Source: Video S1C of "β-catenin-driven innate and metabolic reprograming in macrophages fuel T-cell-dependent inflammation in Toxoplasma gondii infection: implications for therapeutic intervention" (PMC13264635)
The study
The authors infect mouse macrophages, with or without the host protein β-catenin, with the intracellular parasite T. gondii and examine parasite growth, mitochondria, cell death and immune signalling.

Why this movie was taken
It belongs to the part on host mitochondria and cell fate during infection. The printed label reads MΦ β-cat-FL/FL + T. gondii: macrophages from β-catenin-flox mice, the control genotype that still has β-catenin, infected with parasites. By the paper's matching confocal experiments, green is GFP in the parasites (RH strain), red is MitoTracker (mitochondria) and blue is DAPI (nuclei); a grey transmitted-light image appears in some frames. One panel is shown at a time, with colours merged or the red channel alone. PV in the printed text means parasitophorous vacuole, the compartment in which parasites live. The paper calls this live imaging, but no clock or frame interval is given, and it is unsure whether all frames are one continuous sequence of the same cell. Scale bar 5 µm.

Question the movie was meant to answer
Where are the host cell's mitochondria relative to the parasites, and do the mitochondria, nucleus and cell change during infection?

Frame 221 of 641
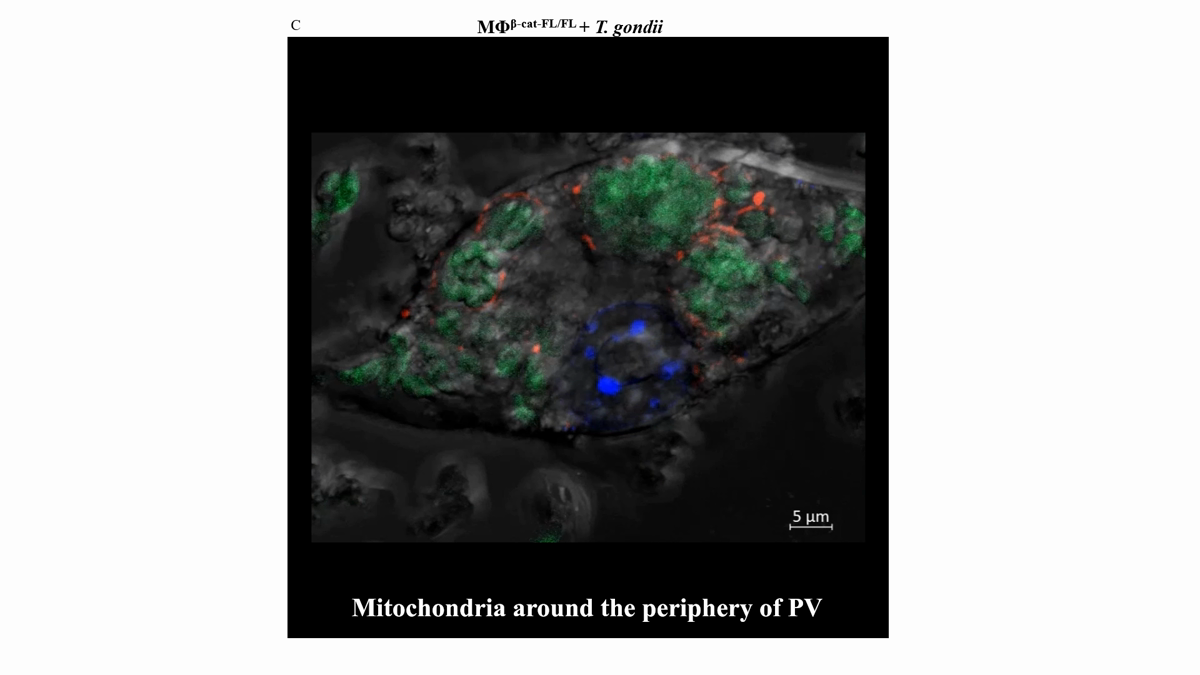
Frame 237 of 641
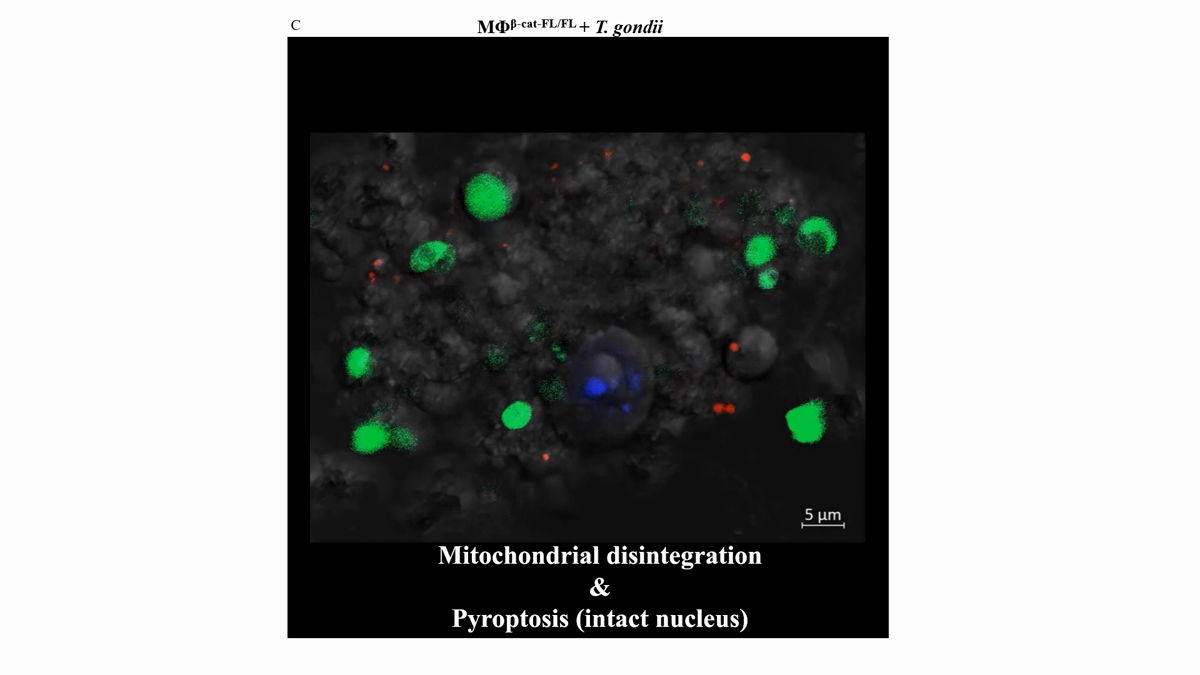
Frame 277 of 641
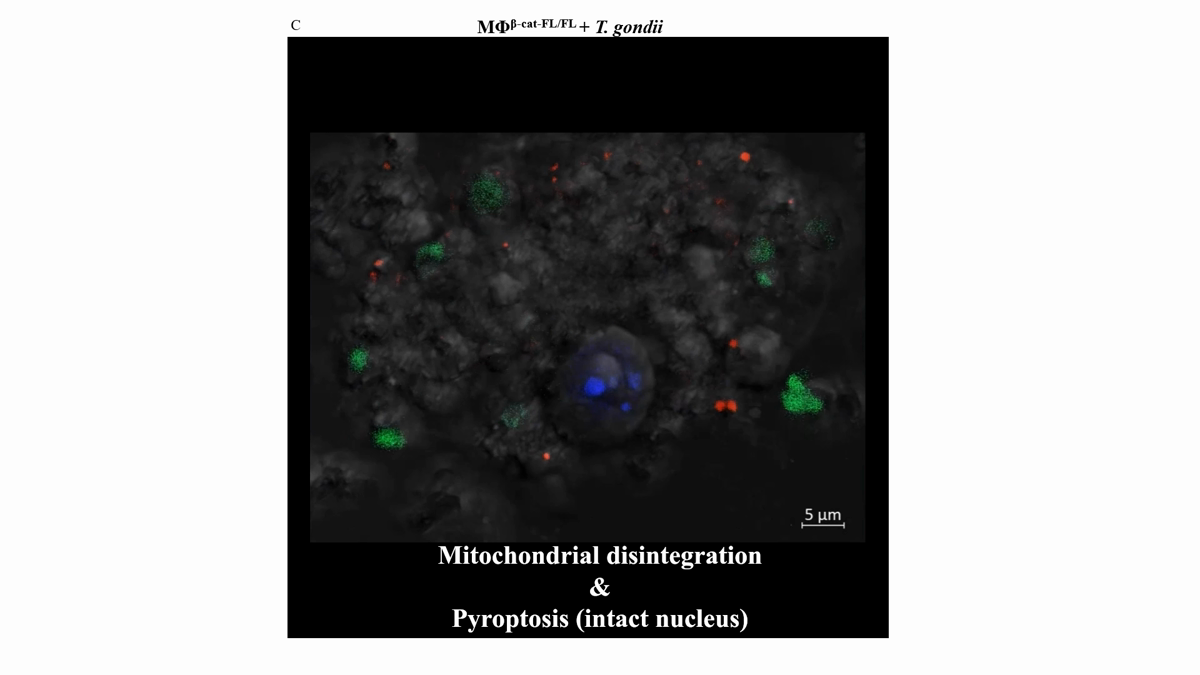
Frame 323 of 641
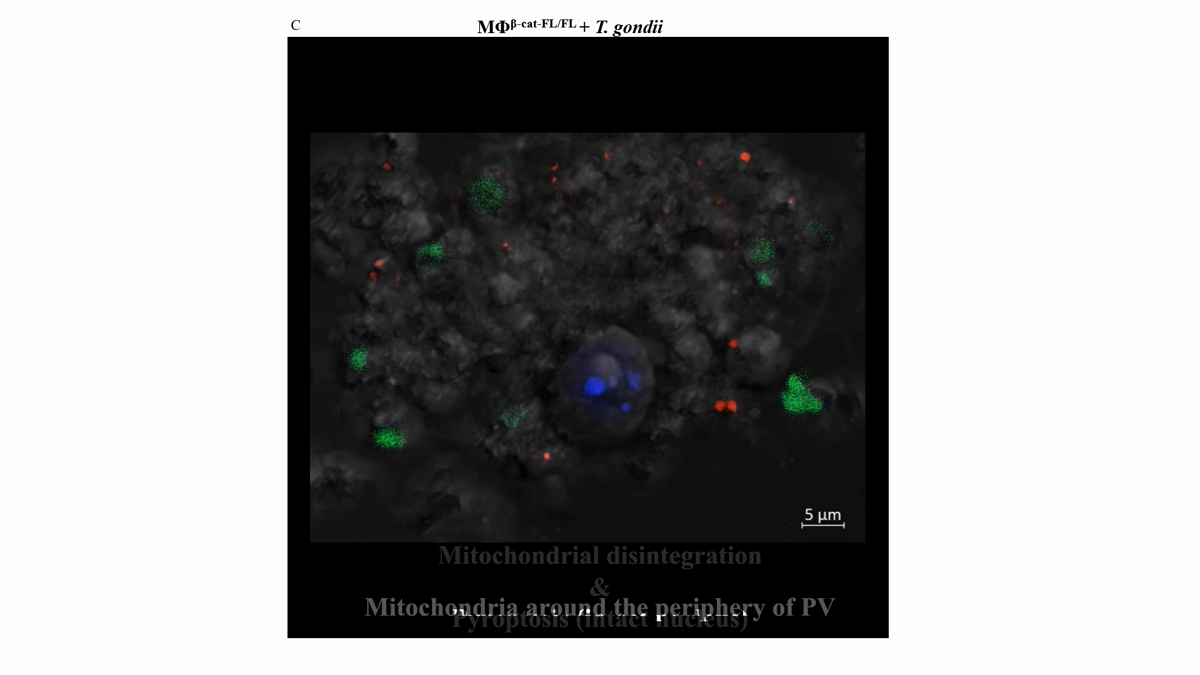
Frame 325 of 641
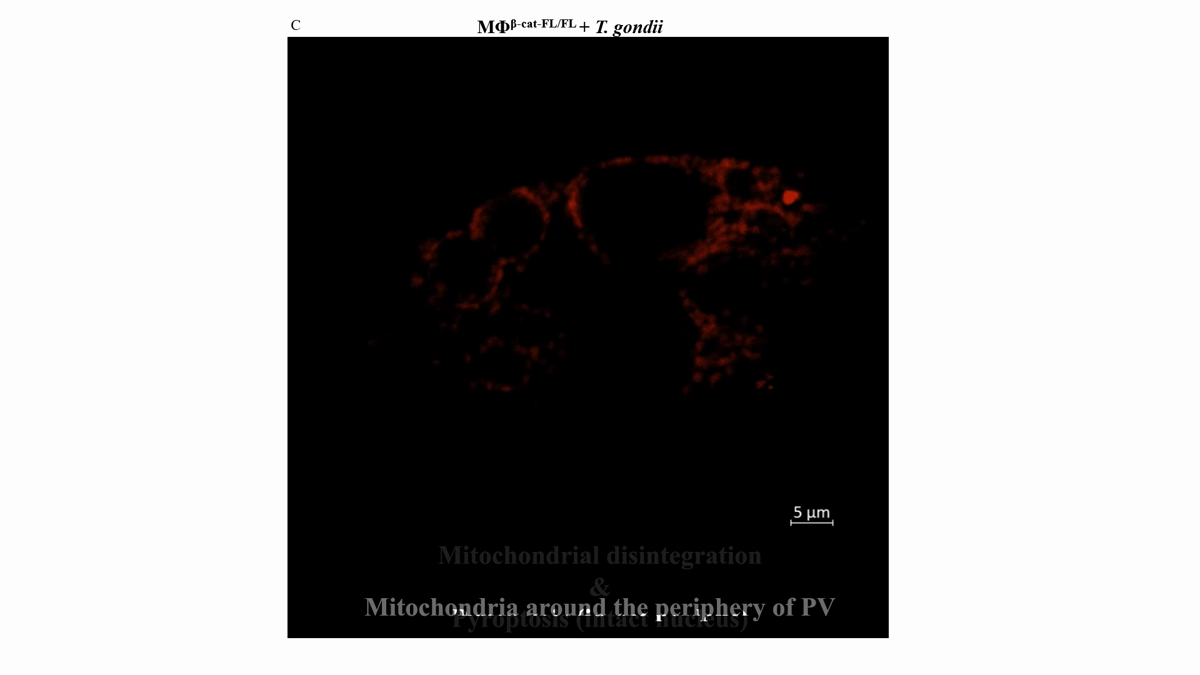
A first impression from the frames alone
A similar arrangement of chromocenters links the intact and wrecked nuclei, hinting that they are one nucleus that shrank. Frames: in the last intact views the nucleus has a dominant DAPI focus low on one side, a focus across from it, a smaller focus below that, and a rounded nucleolus-like body between and above them. The wrecked nucleus shows a similar set: one dominant focus, one across, a small one below, and a round body above. It lies in nearly the same part of the field, and the spacings and nuclear width are both smaller by roughly a quarter to a third (estimated by eye). Knowledge: mouse chromocenters can serve as a fingerprint over short periods. Inference: this may be the same macrophage after shrinkage of an unfragmented nucleus, which would make the cut a real before-and-after of one death. Against this, several foci are missing, only three or four points match, and GFP is brighter after the cut. The notes left identity open; this offers a way to test it.

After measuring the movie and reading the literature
Burst macrophage probably keeps its own, narrower nucleus
In one movie of one infected macrophage, debris beside the cell and bright DNA spots in the nucleus suggest that the intact and burst views show the same cell, whose unfragmented nucleus looks about one third narrower in the single slice shown after rupture.

The first reader asked whether the intact macrophage and the wreck after the cut are one cell whose nucleus shrank. The decisive tests cannot be run: the file has no clock, stage position, depth series, envelope marker or frame in between. Everything below rests on one nucleus in one movie.

I tested identity outside the nucleus first, because a few DNA spots can match by chance. The movie is a slideshow of held stills at constant zoom. Below the cell lie clumps of stuck debris. Similar clumps appear after the burst, moved by about 6-12 pixels. In 6 of 6 late stills before the cut, this strip correlates with the burst field at 0.33-0.40. Flipped copies reach at most 0.17 and 36 strips from another movie, imaged differently, at most 0.16. Not every patch agrees: for the last intact still only 2 of 5 stood out from the rest of the image, and 1 of 7 small blocks did worse than its flipped copy. I judge the same field very likely (0.95), not proven.

Inside the nucleus, 3 of 6 DNA foci, a bright arm and a rounded body keep their arrangement. The spacings shrink to 0.64-0.76 and the DNA outline from about 14.0 to 9.3 µm, near 0.65. The other three foci have no counterpart. Taken alone the pattern is weak: random simulated nuclei match as well in 2.7% of cases at small rotation and 24% at any rotation, and a mirrored fit is almost as good. With the field match, one nucleus is likely (0.9).

What is seen is a narrower DNA profile in one slice. A different focal plane could hide foci but would not draw the others together. A flat nucleus rounding up would do both without losing much volume. A larger transmitted-light disc around the DNA may be an envelope left behind, or out-of-focus material. Volume, cause and mechanism are untested.

The paper says the nucleus "remained intact" and reads this as pyroptosis. Its stills of this experiment, Figs 2K and 4K, give no nuclear measurement; at 30 h one shows a small nucleus and the other a large one. My search found no report of shrinkage. Rounding and condensing of macrophage nuclei as the membrane fails is already known from tracked live cells (PMC6294780). The change fits pyroptosis but cannot separate it from lysis by escaping parasites. The other movie has no DNA channel.

The gain is modest: the cut is probably a real before-and-after of one cell, and one more example of a known change.

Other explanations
1. Different field and cell. For: hard cut, lost foci, very different look, brighter green, failed patches. Against: strip match 0.33-0.40 versus at most 0.17 in controls. About 0.05.
2. Same field, different nucleus. For: the pattern alone matches by chance in 2.7-24% of simulations. Against: same place and rotation; no second nucleus was noticed in the displayed field. About 0.05.
3. Same nucleus, smaller only because of another focal plane. For: a larger DAPI-poor transmitted-light disc lies around the DAPI and the upper foci vanish. Against: a change of plane alone would not draw the same foci together. About 0.1 as the whole explanation.
4. Rounding-up of a flattened nucleus with little volume loss. For: gives a smaller projection, uneven spacing change and lost foci; rounding is known in pyroptosis. Against: nothing here excludes it. About 0.35 as main cause.
5. Chromatin drawn inward inside a less-shrunken envelope. For: the disc is larger than the DAPI area. Against: it may be out-of-plane envelope or a bleb; edge radii were inconsistent (25-72 px by direction, some false edges). About 0.12.
6. Zoom or display change. Scale bar unchanged: rejected for size. Display gain is unknown, so intensity is not interpreted.

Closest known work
Nearest: PMC6294780 (passages opened): live confocal imaging of mouse bone-marrow macrophages in toxin-triggered pyroptosis; Hoechst-stained nuclei round up and condense (Feret diameter falls) together with loss of membrane integrity. Same: a macrophage nucleus rounding and narrowing at rupture. Different: toxin triggers, continuous tracking, permeability dye, no parasite; no chromocenter matching in the passages read. Left as new: only one example in a Toxoplasma-filled macrophage, and the identity check across this movie's cut.
PMC9359995 (passages opened): chromatin compaction before nuclear shrinkage in apoptotic neurons; nuclear swelling in necrotic-like death, which differs from the narrowing here.
PMC7486936 (passages opened): HMGB1 leaves macrophage nuclei on lysis; no nuclear size in the passages read.
PMC7408007 (searched): no nuclear-morphology terms matched.
PMC6600649 (title and opening only): Toxoplasma-induced human macrophage death via GBP1.

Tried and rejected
Results against the reading: (a) patch search, frame 223 to 323: the lower-left patch and the whole strip beat the rest of the image (0.340 vs 0.243; 0.304 vs 0.190), but below-nucleus (0.421 vs 0.447), right edge (0.375 vs 0.433) and upper left (0.326 vs 0.330) did not. (b) Seven blocks of frame 161: 6 of 7 beat their flipped copy, 1 did not (0.121 vs 0.241), and shifts disagreed, several at or near the search limit. (c) Frame 1 to 323: no match; frame 1 also fails to match frame 223, so debris settled or changed during the intact scenes. (d) Mirrored nuclear fit 0.79 versus 0.80. (e) 24% chance match with free rotation. (f) Area ratio 1.01-2.08 at DAPI thresholds of 8 or more: segmentation fails before the cut. (g) DAPI total falls from 236,025 to 130,822 display units; not interpreted, gain and plane unknown. (h) A check scale-bar detection was spoiled by text; replaced by a check.

